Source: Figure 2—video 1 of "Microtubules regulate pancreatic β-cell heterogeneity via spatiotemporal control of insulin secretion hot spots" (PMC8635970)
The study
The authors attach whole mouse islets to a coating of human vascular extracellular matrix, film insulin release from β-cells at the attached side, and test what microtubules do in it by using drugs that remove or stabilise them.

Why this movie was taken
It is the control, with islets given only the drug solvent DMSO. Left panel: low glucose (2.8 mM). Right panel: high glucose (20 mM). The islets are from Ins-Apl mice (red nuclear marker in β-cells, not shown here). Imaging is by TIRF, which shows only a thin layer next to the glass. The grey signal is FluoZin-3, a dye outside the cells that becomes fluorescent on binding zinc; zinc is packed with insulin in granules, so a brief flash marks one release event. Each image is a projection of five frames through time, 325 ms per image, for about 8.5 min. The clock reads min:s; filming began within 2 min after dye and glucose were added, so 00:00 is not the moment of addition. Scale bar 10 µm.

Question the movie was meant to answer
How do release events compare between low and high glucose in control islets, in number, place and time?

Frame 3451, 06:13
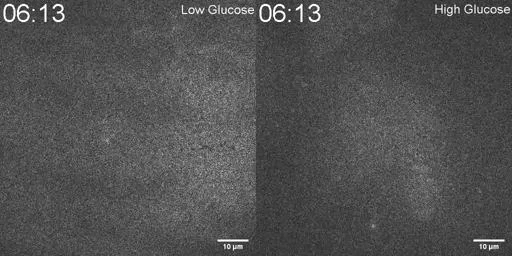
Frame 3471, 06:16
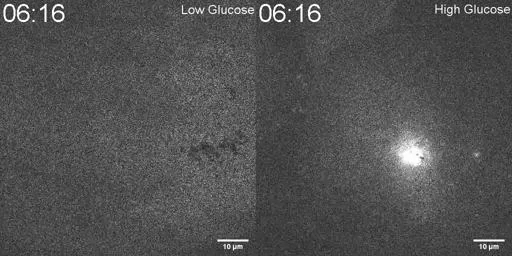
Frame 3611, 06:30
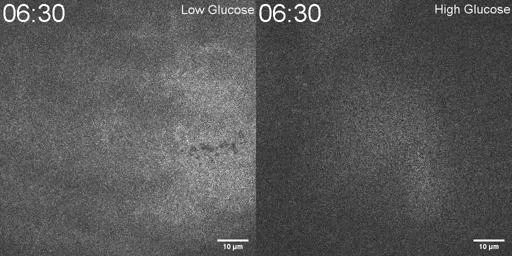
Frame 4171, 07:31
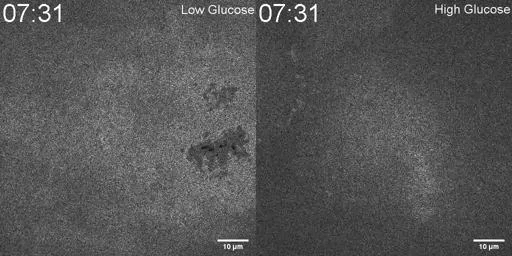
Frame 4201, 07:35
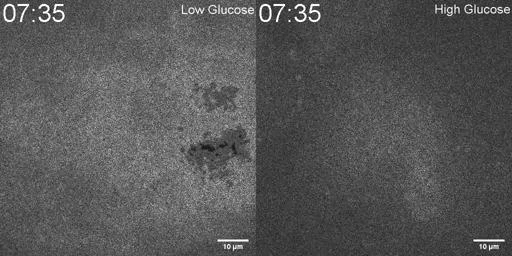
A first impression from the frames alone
Hot-spot release settles to roughly one event every 16-19 s, with one beat missing. From the notes' times, the hot spot fires at 05:53, 05:57, 06:09, 06:16, 06:32, 06:50, 07:09, 07:48 and 08:07. The first gaps are irregular (4, 12, 7 s). The later ones are 16, 18, 19, 39 and 19 s, and 39 s is about twice 19 s. A doubtful mottled patch at 08:23 (place not given in the notes) falls near the next expected time. The notes mention repeats and refilling but not pacing. Known: mouse β-cells can show calcium oscillations with periods of seconds to tens of seconds. Inference: one site may be paced by a cell-level calcium oscillation, or by a fixed refill time after each large discharge, while the rest of the attached face is silent. Few intervals and incomplete image sampling mean chance is a serious alternative.

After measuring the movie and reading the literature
Steady beat of insulin release not established
One spot on a mouse islet really does release insulin repeatedly late in the film, but its apparent 16-19 second rhythm rests on six flashes in a set of frames that skips five of every eight images, so neither the rhythm nor the "missing beat" can be trusted, though a real rhythm is not excluded.

The test that would decide this could not be run: only three of every eight images are available at this site. The rhythm is therefore not established, and not excluded.

What is seen is one release site in one control islet at high glucose. All nine listed flashes are real, lie within about 3 µm, and fall between 353.7 and 487.1 s. The last five gaps are 16.5, 18.2, 18.2, 39.0 and 19.0 s. The doubtful patch near 08:23 lies about 6.5 µm away and is not a further beat.

The gaps are not secure. The authors define an event as a flash in one frame only. In a neighbouring cell shown at the full rate, 12 of 29 bright flash images fall on kept images and all 12 are visible in the main movie; 17 fall between, of which 14 leave nothing and 3 show only an adjacent flash. Flashes at the late site occupy one kept frame in 9 of 9 cases. So an empty 07:28 does not show silence, and any gap may hide events.

The statistics do not all point one way. All eight gaps together are no more regular than chance (CV 0.64, p 0.13), but the chosen late run is nominally more regular (p 0.027; 0.063 allowing for the choice of run). In a matched simulation, an 18.7 s clock fitted to the data gives such a run in 2.2% of trials and random firing in 0.10-0.43%. This went against my first argument, that sparse sampling itself speaks against pacing, and I withdraw it. The comparison flatters the clock, because period, jitter, start and site came from the same data. Against pacing, none of 8 other clusters or sites with six or more events is as regular, and the paper finds waiting times compatible with independent events at each cluster size. I judge irregular release plus selection the likeliest account, at about 80%.

The causes are untested. No calcium was recorded in this cell; in one control calcium movie, at onset, peaks come every 2.4-4.4 s, while slower rhythms are known. Flash size gives no sign of refilling, with eight gaps and saturated signals.

The nearest opened paper is the source itself, which already describes repeated release at hot spots and treats its timing in bulk. What would be new, a regular beat at one site, remains unproven. Reading every image here would settle it.

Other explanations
1) True pacing near 18.7 s, cause unknown (about 10%). For: a check as above. Against: needs five missed-image misses to be nearly absent, irregular earlier events at the same place, 0 of 8 other sites alike.
2) Pacing specifically by calcium: untested, no calcium recorded in this cell; included in 1. Fast islet Ca2+ oscillations at about 5 per min are described (PMC8021717). In the paper's control Ca2+ movie (1 movie, onset only, another islet) peaks come every 2.4-4.4 s. Faster clocks at 9.35 or 6.23 s reproduce the pattern in only 0.01-0.19% of runs, no better than Poisson; a 3 s clock was not simulated.
3) Fixed refill after each discharge: no support, weak test. A wait-reset process at 18.7 s fits as well as a clock (2.1%). But flash size varies over tenfold and does not rise with the preceding wait (Spearman -0.57, p 0.14, n 8) or predict the next (-0.48, p 0.23); saturation and missed events limit this.
4) A hot spot that slows without rhythm (about 10%). For: shorter gaps before 376 s. Against: few events.

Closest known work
PMC8635970 (source, opened in passages): same movie; repeated release at hot spots and waiting times within clusters judged independent. Left over: the timing at this one site, which it does not discuss and which is not established here.
PMC4079948 (opened in passages): non-random sites of granule fusion in intact mouse islets, facing the vasculature; no fixed period at one site in the passages read.
PMC8021717 (opened in passages): fast Ca2+ oscillations about 5 per min on slower ones; calcium, not release at one site.
PMC11795275 (abstract opening only): compound exocytosis in human β-cells; relevant to large flashes, not pacing.
Topic searches found no report of a single site with a fixed release interval; they match titles and abstracts only.

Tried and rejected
Noise: rejected, 9 of 9 flashes far above background. The 08:23 patch as next beat: rejected, about 6.5 µm away. The 07:28 gap: empty in kept frames only. Refill by flash size: no support. My own argument that incomplete sampling makes true pacing unlikely: withdrawn after the matched simulation of a check. Faster clocks at 9.35 and 6.23 s: no better than Poisson. First detection in Fig 4-video 1 used too low a threshold (746 mostly noise hits), replaced by flashes above 60. A check returned nothing and was rerun as a check.

